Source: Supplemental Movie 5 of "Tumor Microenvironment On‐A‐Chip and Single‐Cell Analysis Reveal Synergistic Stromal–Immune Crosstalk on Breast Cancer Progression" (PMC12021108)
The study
The authors build a 3D microfluidic model in which a tumor region of human triple-negative breast cancer cells (Sum159, in collagen I and Matrigel) is surrounded by a collagen I stroma region. Rows of trapezoidal microposts bound the regions. The stroma is left empty or loaded with patient-derived fibroblasts, macrophages or both, to study how the cell types affect one another.

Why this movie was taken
It belongs to the live tracking of each cell type. This is the co-culture of Sum159 cells and macrophages, without fibroblasts; the macrophages (derived from human THP-1 monocytes) are the cells followed. Sum159 cells express mCherry (red); macrophages are described as unlabeled in a related movie and would be seen in the gray transmitted-light image. Numbered colored dots and lines are manual tracks added afterward, not fluorescence. Single panel, 10x objective, one frame every 45 min; the printed clock runs from 00:00 to 16:30 (read as h:min). Recording began after about 48 h of culture. Scale bar 50 µm. The frames do not label the regions or the side on which the tumor region lies.

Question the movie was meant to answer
How do macrophages move through the 3D matrix when cultured with cancer cells, in speed, distance and direction?

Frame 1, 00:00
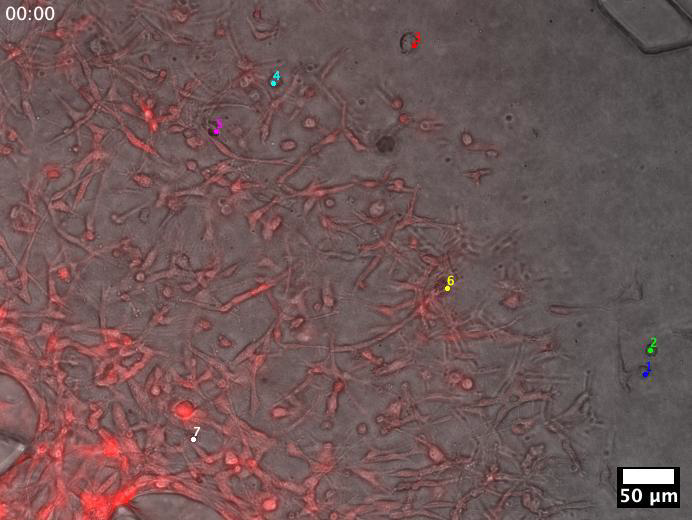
This is a small tumor–stroma boundary in which mCherry-expressing Sum159 cells and unlabeled THP-1-derived macrophages share a 3D matrix. Sum159 cells are mesenchymal: they elongate, grip collagen through integrins and pull themselves forward, often loosening fibers with proteases. Macrophages in other 3D matrices either squeeze through pores with weak adhesion or crawl with long, adhesive protrusions. In other breast cancer models the two cell types attract each other, tumor CSF-1 acting on macrophages and macrophage EGF on tumor cells. Here the test is whether macrophages beside cancer cells travel far, and whether they share a direction.

After about 48 h of culture, the cancer cells are already spread and probably invading. They form a dense, mCherry-bright network around the posts and thin out into separate spindle-shaped cells, some with long processes, before nearly empty matrix. The dense side is probably nearest the tumor region, though nothing marks it. A minority are rounded, which could mean division, poor adhesion or death.

The seven tracked macrophages start in different surroundings: 4, 5, 6 and 7 lie among cancer cells, 3 is a rounded cell just outside them, and 1 and 2 sit close together in sparse matrix. One frame cannot yet show speed or direction.

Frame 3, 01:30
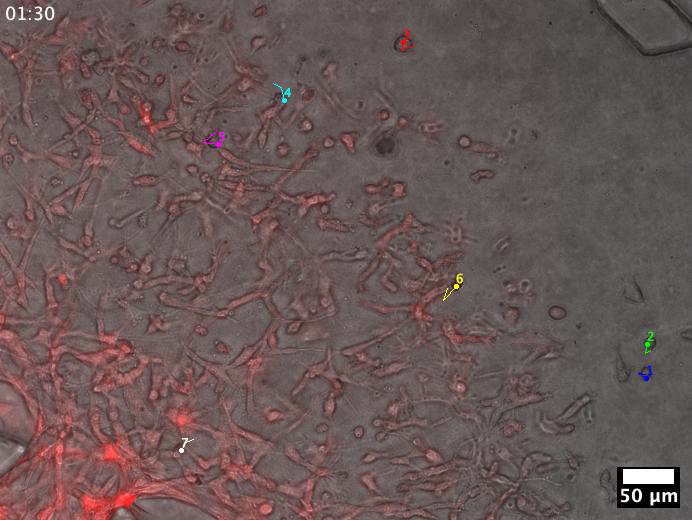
The macrophages are active but mostly probing locally, with no shared heading yet. Macrophages 5 and 6 each move roughly 10-20 µm, then turn back, ending about 10 µm from where they began. Cells 4 and 7 persist more, covering about 15-20 µm net in different directions. In the sparse matrix, 1 and 2 make only small shifts, and rounded 3 hardly leaves its place, its track mostly wandering within the cell's own width. This suggests that contact guidance or cues among the cancer cells promote movement, but seven cells and two steps cannot establish it.

The Sum159 cells reshape without a clear advance of their front. One isolated spindle at the edge shortens, then rounds up, as adherent cells do before mitosis or on losing adhesion. Near macrophage 7, the rounded, mCherry-bright cell becomes a touching pair by 00:45, then an irregular, spread-looking patch, probably division followed by respreading; blebbing death remains possible.

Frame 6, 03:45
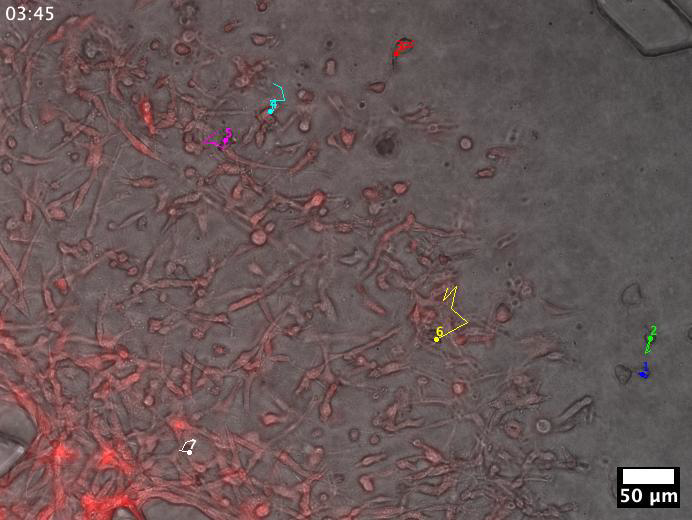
The macrophages now diverge into one traveller and several local searchers. Macrophage 6 moves about 20, 20 and then 35 µm in successive steps (roughly 0.5-0.8 µm/min), first along the edge of the cancer cells, then outward, then back among them. Such sharp turns suggest searching of matrix gaps and cell surfaces more than steady chemotaxis, though the 45-min interval hides the path between points.

Rounded 3 polarizes without really travelling: it elongates by 02:15, and by 03:45 it extends a thin process roughly 15-20 µm long toward the cancer cells while its body shifts only about 5 µm. The marked point jumps farther because it now sits at the base of the process. The cell was therefore probably between protrusive phases, not inert. Macrophages 4 and 7 now turn and pause, so their earlier persistence was short-lived; 5, 1 and 2 stay local.

The Sum159 front still does not clearly advance. The mCherry-bright patch near 7 draws into an elongated, spread cell, favouring respreading over death. Several other cancer cells round up, perhaps for mitosis, but no cleavage is visible in them yet.

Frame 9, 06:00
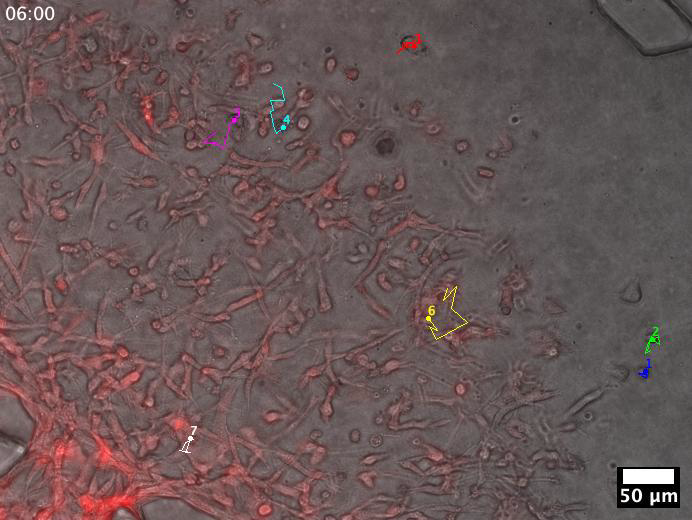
The macrophages keep switching between short runs and pauses, so neither the fast cells nor the directions stay fixed. Macrophage 5, earlier a local searcher, now makes the straightest run, about 20 µm net at roughly 0.15 µm/min. Macrophage 6 slows to steps of 10-15 µm and doubles back among the cancer cells, perhaps held by adhesion or tight pores. Macrophage 4 resumes its earlier heading, opposite to 5's, then hooks back; 7 pauses, then steps about 12 µm toward the mCherry-bright cell beside it. One shared gradient steering them all therefore looks unlikely.

Macrophage 3's reach toward the cancer cells is brief: the process is gone by 04:30, and the body elongates and reshapes while moving back only about 5-10 µm, much less than its marked point. In the sparse matrix, 2 makes a small loop. Macrophage 1 barely shifts, and a dim, compact cell that had pulled in its long process now lies against it. This is the closest contact so far, although the neighbour shows no clear mCherry and may not be a tumor cell.

Among the Sum159 cells, one in the dense region rounds up by 04:30 and is an irregular, possibly two-cell patch by 05:15, consistent with mitosis. A spindle at the sparse edge pushes its tip outward about 15-20 µm, but the front as a whole does not clearly advance.

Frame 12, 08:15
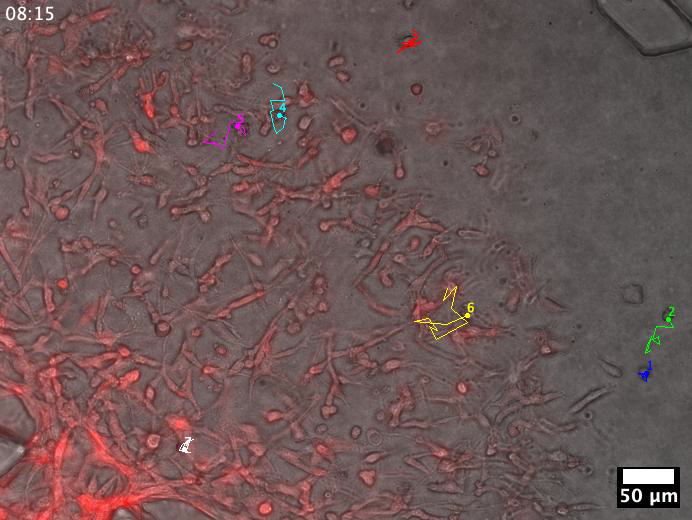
The macrophages keep searching back and forth, and motility now clearly extends beyond the dense cancer cells. Macrophage 2, until now local in sparse matrix, steps about 10-17 µm each time and shifts about 24 µm net, leaving roughly 55 µm between itself and neighbour 1, which stays put. A dense layer of cancer cells is therefore not required for movement, which weakens my earlier contact-guidance suggestion, though a few dim spread cells lie nearby. Macrophage 2 also gains no ground toward the main tumor-cell network, so attraction to it does not dominate here. The dim cell that lay against 1 draws away and elongates, ending that contact without visibly setting 1 in motion.

Macrophage 6 accelerates again, covering about 30 then 20 µm outward (up to 0.7 µm/min) and returning close to an earlier turning point. It may be reusing a gap or matrix path, though this is a guess. Macrophage 5's straight run ends in hovering, 4 backtracks about 10 µm, and 7 retreats from its mCherry-bright neighbour. Macrophage 3 only jitters.

Among the Sum159 cells, two in the dense region round up by 08:15, one beside 7, consistent with mitotic entry, though neither has cleaved. One small mCherry-positive cell leaves the edge nearest macrophage 3, moves about 20 µm into open matrix and is rounded by 08:15. The front as a whole does not yet clearly advance.

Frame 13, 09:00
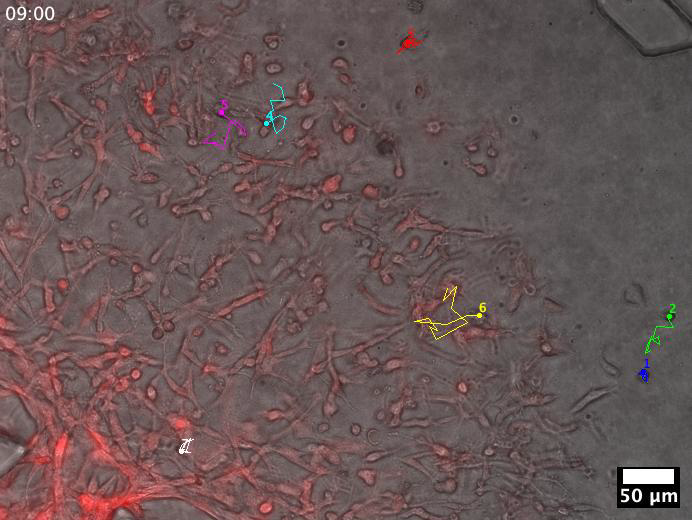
The cancer cells are dividing within the matrix. In the dense region, one large rounded Sum159 cell becomes two touching, smaller round cells of similar size. This is the clearest evidence of mitosis so far, and it places cytokinesis within a single 45-min interval. The daughters have not yet respread. The rounded cell beside macrophage 7 instead becomes a flat, irregular patch without a clear pair, so its division remains unproven. Proliferation can therefore increase crowding here even though the front does not clearly advance.

The macrophages again exchange roles. Macrophage 5 leaves its hovering spot with a step of about 20 µm (roughly 0.5 µm/min), and 4 moves about 14 µm; both head deeper among the cancer cells. Macrophage 6 goes the opposite way, about 12 µm farther outward, which again argues against one shared gradient. Macrophage 2's run stalls to a few µm, while 1, 3 and 7 barely move. Probably each cell alternates between polarized runs and loss of its leading protrusion.

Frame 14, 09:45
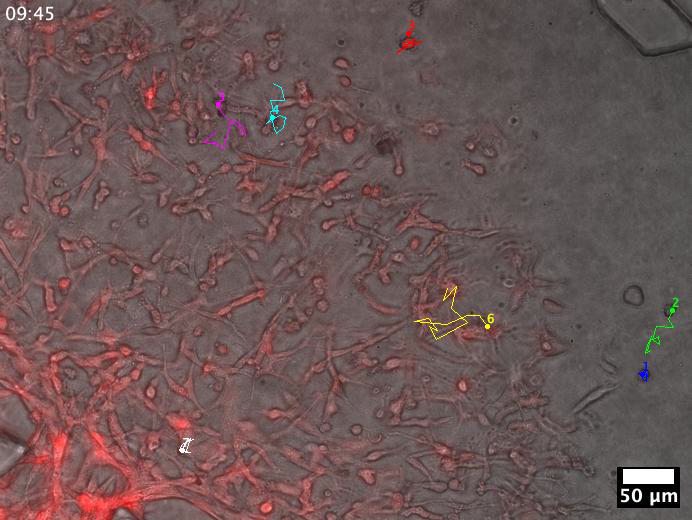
The dividing Sum159 cells are completing their cycle of shape change. The two round daughters in the dense region are gone as spheres: an elongated, tapered cell now lies where one was, and the other is no longer distinct among spread neighbours. At least one has most likely respread, regaining integrin grip and a mesenchymal shape within about 45 min of being seen as a pair. That rapid recovery would let proliferation add migratory cells, not only crowding. Near the upper edge, another rounded mCherry-bright cell becomes two smaller, touching bodies, probably a second cleavage. In the sparse matrix, an irregular isolated cell near macrophage 2 rounds up, from mitosis or lost adhesion.

The Sum159 cell that had left the edge below macrophage 3 now flattens and moves about 20 µm farther into open matrix. This is single-cell escape: it has lost its neighbours yet still migrates.

The macrophages are in a slow phase. Macrophage 6 turns but keeps moving outward, about 13 µm (0.3 µm/min), while 5 keeps its heading but halves its step to roughly 9 µm. Macrophage 4 backtracks about 8 µm, and 2 creeps about 6 µm farther from 1. Macrophage 3's point shifts about 9 µm, though its body hardly moves; 1 and 7 stay put.

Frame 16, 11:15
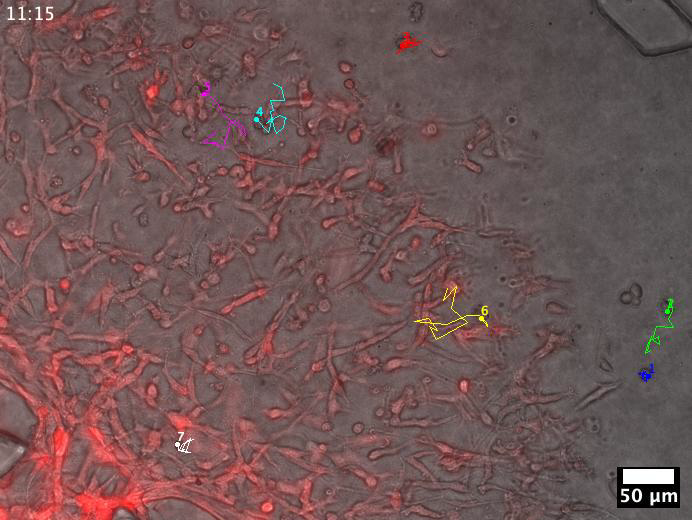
Mitosis may now reach the sparse matrix, but in an abnormal form: the isolated cell near macrophage 2, rounded at 09:45 and still single at 10:30, is three touching round bodies of unequal size by 11:15. Its rounding was therefore probably mitotic, and three bodies suggest a multipolar division, which cancer cells are known to make [PMC2289843]; a two-way division with a large bleb, or blebbing alone, could look the same. It shows no clear mCherry, so its identity is uncertain. The signal is weak across this whole outer side, and THP-1 cells differentiated with phorbol ester largely stop cycling [PMC7347797], both of which would favour a dim tumor cell. One mCherry-bright cell in the dense region instead stays round throughout, so rounding alone does not prove division.

The escaped Sum159 cell covers about 30 µm more (roughly 0.3 µm/min) and draws level with macrophage 3, passing it without visible contact. Elsewhere at the front, a compact Sum159 cell stretches into a branched shape.

The macrophages keep trading runs for stalls. Macrophage 4 becomes fastest, about 15 then 18 µm (up to 0.4 µm/min), with a sharp turn between. Macrophage 5 runs about 15 µm, then nearly stops. Macrophage 6 ends its outward run and turns back slowly, while 2 goes out and back about 10 µm. Macrophage 7 creeps about 8 µm; 1 and 3 remain local. These reversals still suggest local searching.

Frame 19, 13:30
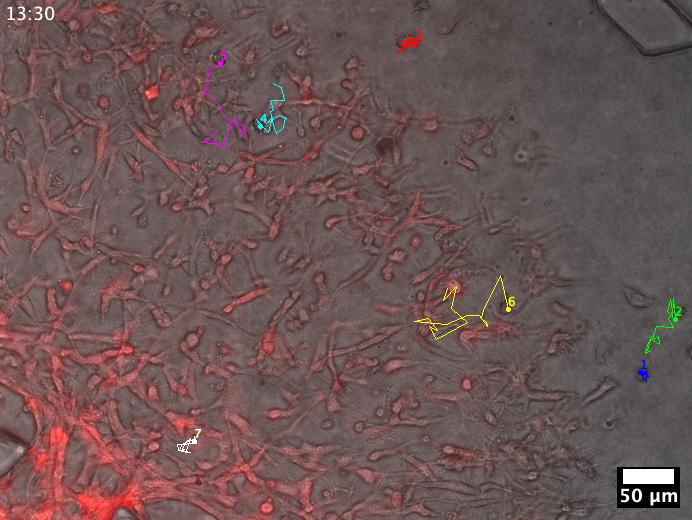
The macrophages stay in search mode, and the fastest runs again cancel out. Macrophage 6 covers about 37 then 35 µm (0.8 µm/min), reversing almost directly between them, so it ends much nearer its start than its path length suggests. In sparse matrix, 2 likewise goes about 20 µm out and back, perhaps along a permissive gap. Macrophage 5 is the exception: despite one pause it keeps its general heading, ending about 35 µm away. Macrophage 7 breaks its local pattern with a roughly 19 µm step, then hovers near its mCherry-bright neighbour; 4 stalls, and 1 and 3 remain local.

Near 2, the three touching bodies become one lobed, tailed body by 12:00 and a single spread cell by 13:30. If this was mitosis, cytokinesis probably failed and left one cell, perhaps polyploid; if the lobes were blebs, they were simply withdrawn. Without a nuclear marker the two cannot be separated. Beside the lower post, a Sum159 cell rounds at 12:00 and is no longer round by 12:45, without visible cleavage.

The Sum159 front is now slowly invading. Compared with 06:00, the middle of the edge reaches about 30-40 µm farther, and spread cells occupy more of the outer matrix. The escaped cell near macrophage 3 goes about 25 µm farther and passes beyond it.

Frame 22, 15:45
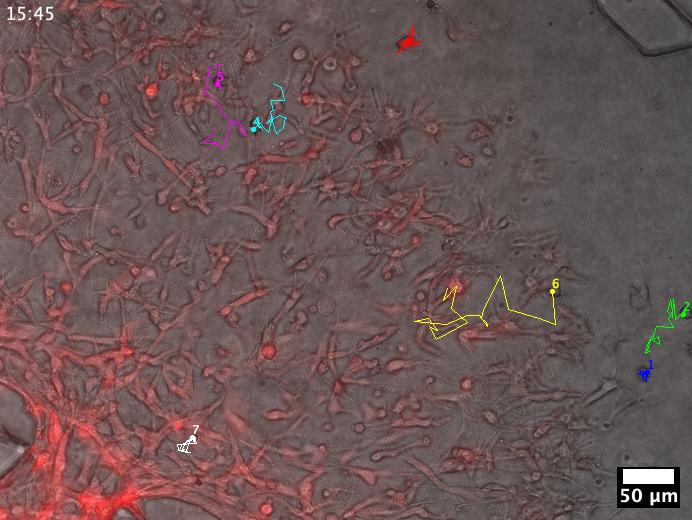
Macrophage 6 turns from back-and-forth search into real displacement. It keeps one heading for two steps, about 32 then 17 µm outward (0.7, then 0.4 µm/min), turns almost at right angles and covers another 32 µm near the outermost cancer cells. It ends about 45 µm from its 13:30 position, so its runs no longer cancel, though it turns before entering the open matrix. Perhaps matrix or cell density steers it there, but one track cannot show this. Macrophage 5, my earlier exception, reverses about 20 µm along its recent route, then hovers, so its heading did not last either. Macrophage 2 moves about 12 µm and stalls; 4 creeps; 1, 3 and 7 remain local.

Among the Sum159 cells, a large round one in the dense region gives way to two small touching spheres by 14:15 and elongated shapes by 15:00, probably division and respreading again. A brighter neighbour is round by 15:00, perhaps entering mitosis, but has not cleaved by 15:45. The front keeps the ground it gained, and spread cells fill slightly more of the outer matrix. The escaped cell beyond macrophage 3 stops advancing and only reshapes, so cancer cells too alternate runs with pauses.

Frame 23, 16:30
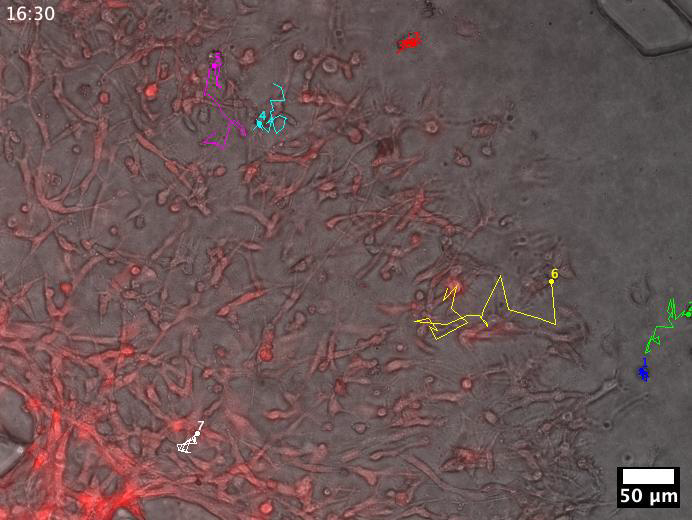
The macrophages end the recording still searching, without a shared heading. Macrophage 6 holds its course along the outer cancer cells but slows to about 10 µm (0.2 µm/min), while 5 now moves fastest, about 20 µm (0.4 µm/min) back toward the far end of its earlier run. Macrophages 4, 7 and 2 creep 5-8 µm, and 1 and 3 remain local.

Over the whole record, 6 ends about 100 µm and 5 about 65 µm from where they began, in different directions; 2 ends about 50 µm away, leaving its neighbour 1 behind, and 4 about 40 µm. Macrophages 1, 3 and 7 end within 10 µm of their starts. Repeated reversals make paths much longer than net displacement, especially for 6. This favours intermittent searching, probably shaped by local adhesion and matrix gaps, over one dominant attractant gradient, though seven cells cannot exclude weak bias.

In the dense region, a round, mCherry-bright Sum159 cell becomes lumpy and elongated, either cleaving or blebbing; two daughters are not resolved. The front barely changes in this last step but lies some 20-40 µm beyond its early position along parts of the edge, a slow invasion that shows only over hours.

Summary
MCherry-expressing Sum159 cells and unlabeled THP-1-derived macrophages occupy the same matrix but behave differently. The spread, spindle-shaped cancer cells form a network that thins toward nearly empty matrix. They reshape, round and probably divide throughout. The front is steady until about 07:30, then creeps outward by some 20-40 µm along parts of its edge, while spread cells occupy more of the outer matrix. One Sum159 cell leaves the edge and passes macrophage 3, ending about 110 µm from its start. The best-resolved division gives two round cells at 09:00, at least one of which appears to have respread by 09:45; another probable case runs from 14:15 to 15:00.

The macrophages alternate between runs, pauses and reversals, probably by building and losing a leading protrusion. Macrophage 6 searches among the cancer cells early, reverses again up to 13:30, then travels outward. Macrophage 5 runs mainly between 08:15 and 13:30. Macrophage 2 moves off through sparse matrix from about 06:00, while 1 and 3 remain local. The closest contact is a dim cell of uncertain type lying against macrophage 1 from about 03:00 to 06:00. The pattern fits intermittent searching shaped by local adhesion and pores, but neither adhesion nor collagen was visualized.

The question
The movie answers this partly. Most macrophage steps are below 0.5 µm/min, with bursts near 0.8 in macrophage 6 (03:45, 12:45 and 13:30). Comparing 00:00 with 16:30, net displacement is about 100 µm for 6, 65 for 5, 50 for 2, 40 for 4, and under 10 for 1, 3 and 7. Macrophage 6 travels roughly 400 µm to achieve its 100. Steps below about 10 µm may be marking differences on one cell body, as macrophage 3 shows.

Directions differ: 6 goes outward, 2 moves away from the cancer cells, and 4 and 5 diverge. By contrast, six of eight edge Sum159 cells measured in the paper's companion movie of this same field end 13-109 µm farther outward. Seven macrophages, projected tracks, 45-min sampling and no macrophage-only comparison here mean that cancer-cell effects or weak bias cannot be judged.

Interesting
1. Division may have different outcomes inside the matrix. A dense-region Sum159 cell gives two equal daughters, with respreading within about 45 min (09:00-09:45), whereas a dim isolated cell near macrophage 2 forms three unequal bodies at 11:15 that become one cell by 13:30. The second could be a failed multipolar division, leaving a polyploid cell, or blebbing. Confidence is high for the shapes, low for the cause. A histone reporter with 5-min z-stacks would test it.

2. Macrophages 1 and 2 start as close neighbours in sparse matrix, yet 2 leaves and 1 stays within a few µm. This could reflect different activation, adhesion, viability, very local pore structure, or the dim cell that lies against 1 early on, although 1 stays put after it withdraws. The difference is clear; its cause is unknown. Collagen reflection imaging, a viability dye, and integrin or ROCK inhibition, followed by staining of tracked cells, could separate these.

3. One mCherry-bright Sum159 cell in the dense region seems to stay round from 00:00 to 16:30, much longer than its dividing neighbours. It could be arrested in mitosis, poorly attached or dying, although the retained mCherry argues against early lysis. Confidence is moderate that it is the same cell, low on cause. DNA, phospho-histone H3 and caspase reporters would distinguish these states.

